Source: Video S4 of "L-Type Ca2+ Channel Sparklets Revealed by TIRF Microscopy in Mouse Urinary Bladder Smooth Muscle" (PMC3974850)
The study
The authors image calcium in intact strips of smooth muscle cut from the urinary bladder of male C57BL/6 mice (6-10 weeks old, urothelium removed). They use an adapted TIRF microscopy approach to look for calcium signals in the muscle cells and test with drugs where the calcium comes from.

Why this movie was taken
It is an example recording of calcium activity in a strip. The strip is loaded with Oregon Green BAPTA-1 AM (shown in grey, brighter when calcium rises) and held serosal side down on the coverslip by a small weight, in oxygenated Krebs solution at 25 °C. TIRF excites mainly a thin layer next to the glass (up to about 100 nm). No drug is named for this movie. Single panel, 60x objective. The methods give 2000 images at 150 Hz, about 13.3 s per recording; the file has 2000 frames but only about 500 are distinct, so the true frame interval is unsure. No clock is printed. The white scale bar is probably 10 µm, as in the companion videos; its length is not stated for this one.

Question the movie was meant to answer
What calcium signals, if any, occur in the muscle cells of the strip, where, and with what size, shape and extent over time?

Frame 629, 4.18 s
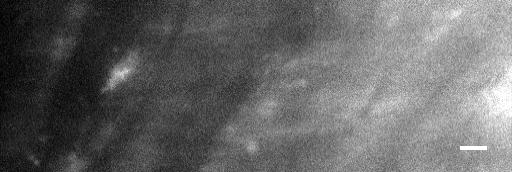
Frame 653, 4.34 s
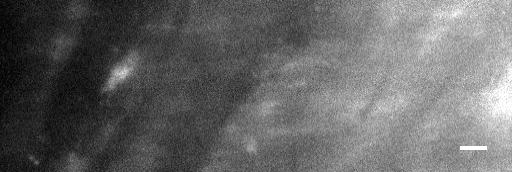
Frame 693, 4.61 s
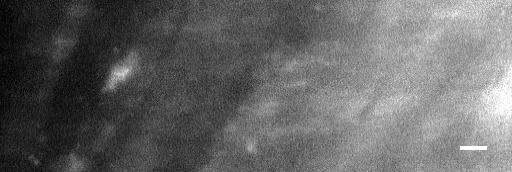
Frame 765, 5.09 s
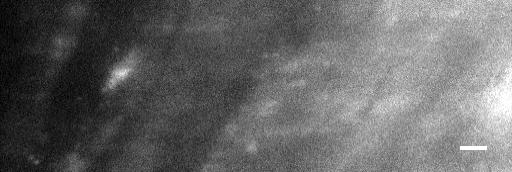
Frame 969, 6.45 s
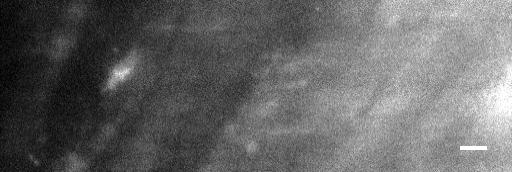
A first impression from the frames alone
One recurring site gives three different outcomes: sideways spread, confinement, then a lengthwise wave. Seen in the frames: this site discharges at about 4.35, 7.73 and 11.5 s, at intervals of about 3.4 and 3.7 s. The first signal broadens to about 18 µm, wider than one detrusor cell. The second stays about 8 µm wide. The third is followed by ordered peaks about 20 µm down the same fibre. All sizes assume a 10 µm bar. Peak size does not explain the differences simply: the rises are about 11%, 8–9% and 12%, so the first and third are similar but spread in different directions. Inference: the trigger site may be fixed while the readiness of what surrounds it (gap junctions, store load, refractory release sites) decides where calcium goes.

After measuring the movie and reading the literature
A neighbouring source mimics sideways calcium spread
A spot in a strip of mouse bladder muscle fires calcium three times, and the one firing that seems to spread sideways overlaps with a second source beside it that also fires without it.

What cannot be tested comes first. Video S4 has no depth information, membrane marker or drug, and only three discharges of the site. Cell identity, calcium source and coupling stay open.

The three discharges are real: site A rises 11-13% at frames 617, 1141 and 1709, well above motion effects. Their areas differ, about 451, 123 and 210 µm² if the bar is 10 µm.

The sideways case, one of three, is not simply spread from A. A second focus, B, appears about 15 µm away. In two of B's three events above 5%, A is silent. Shapes from either B-alone event improve the fit of the broad discharge from 0.64 to 0.78-0.82. A blurred version of A, standing for passive spread, reaches 0.73 at most, and so does the best of 38 control windows. A alone covers 197 of 451 µm²; A plus B covers 361.

Several measurements go against this. Raw half-rise times run from A through the midpoint to B. Peaks run from B, and once A's own light is subtracted most half-rises do too, but a weak early remainder stays near A, and the differences are close to one distinct frame. Only one of the two B-alone events travels the path seen in the broad discharge, with the same delay; the other dies out before its end. B also followed A in two of three discharges. The shift test gives p 0.014, but it is post hoc and rests on a 4% bump with p 0.09 alone. A may therefore sometimes trigger B, or a signal climbing from the lower edge may precede both.

The third outcome holds better: ordered peaks over 34 µm at about 39 µm/s. It dims and re-brightens at a locus that also rises at other times, so relay and separate events both fit.

In none of three other movies did I find this pattern. Unequal events at one site occur in S1 and S3, but the most extreme is a merge with a whole-cell transient.

The paper's seven figures, table and text do not compare these events; the legend mentions only waves. The nearest opened paper reports a retinal arteriole site giving isolated or prolonged release without obvious relation to spark size. What is left is one example, in one strip, of a neighbouring source that looks like sideways spread: a caution for reading projected images of overlapping fibres.

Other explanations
1. Single site A whose calcium spreads sideways, steered by the readiness of what surrounds it (first reader). For: E1 and E3 peaks alike; raw onset order A to B. Against: B fires without A in 2 of 3 events above 5%; blurred A fits worse than B shapes. About 12%.
2. A sometimes triggers B (weak coupling). For: B follows A in 2 of 3 discharges by 8-12 frames. Against: second B rise weak, post hoc, p lost at a 5% threshold. About 35%; compatible with the best explanation.
3. Common upstream trigger rising from the lower edge, frames 557-625. Against: a similar lower-fibre event at 1360-1430 is followed by neither A nor B, 1 of 2. About 20%; also compatible.
4. Scatter or out-of-focus light from A. Against: E3, as bright, leaves B at 1.4%. Under 5% for E1; possible for the E2 bump.
5. Movement. Against: local shifts are small. Under 5%.
6. The E3 'wave' is two separate events. For: dimming at 1778 then re-brightening; S also rises apart from A. Against: ordered peaks to frame 1857. About 35%.

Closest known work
Nearest opened: PMC2638024 (passages), rat retinal arteriole. Same: isolated release or prolonged oscillation at different times at one site, not obviously correlated with spark amplitude. Differs: duration on line scans, not direction; no neighbouring source.
PMC13134435 (passages), review. Same: adjacent urethral muscle cells fire asynchronously and their waves do not cross. Differs: urethra; for detrusor it describes action potentials spreading through gap junctions.
PMC7021722 (passages), mouse detrusor slices: cells with and without spontaneous activity; no repeated-site comparison in the passages read.
PMC4288706 (abstract only): model of variable puffs becoming waves.
PMC1665119 (Hashitani 2004, detrusor Ca2+ transmission): not in the open collection, probably closest in tissue and untested.
Left as new: only this one example, in mouse detrusor TIRF, of a neighbouring source overlapping a discharge so that it looks like sideways spread.

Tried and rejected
Passive spread, modelled as blurred A shapes (10-30 px): fits E1 worse than B shapes. Control windows, n=38: none reaches the B-shape fit. My earlier statement that the points between A and B reach half-rise together was a sampling limit; finer estimates give a small A-to-B raw order, reversed for most points after removing A's light. My earlier statement that the B-alone path equals the E1 path holds for 1 of 2 events. Motion too small; whole-frame phase correlation gave exact zeros and was not used. S3 size jump was a merge. A-to-S lag tests discounted because S overlaps A's fibre. Spread against preceding interval cannot be tested with three events.

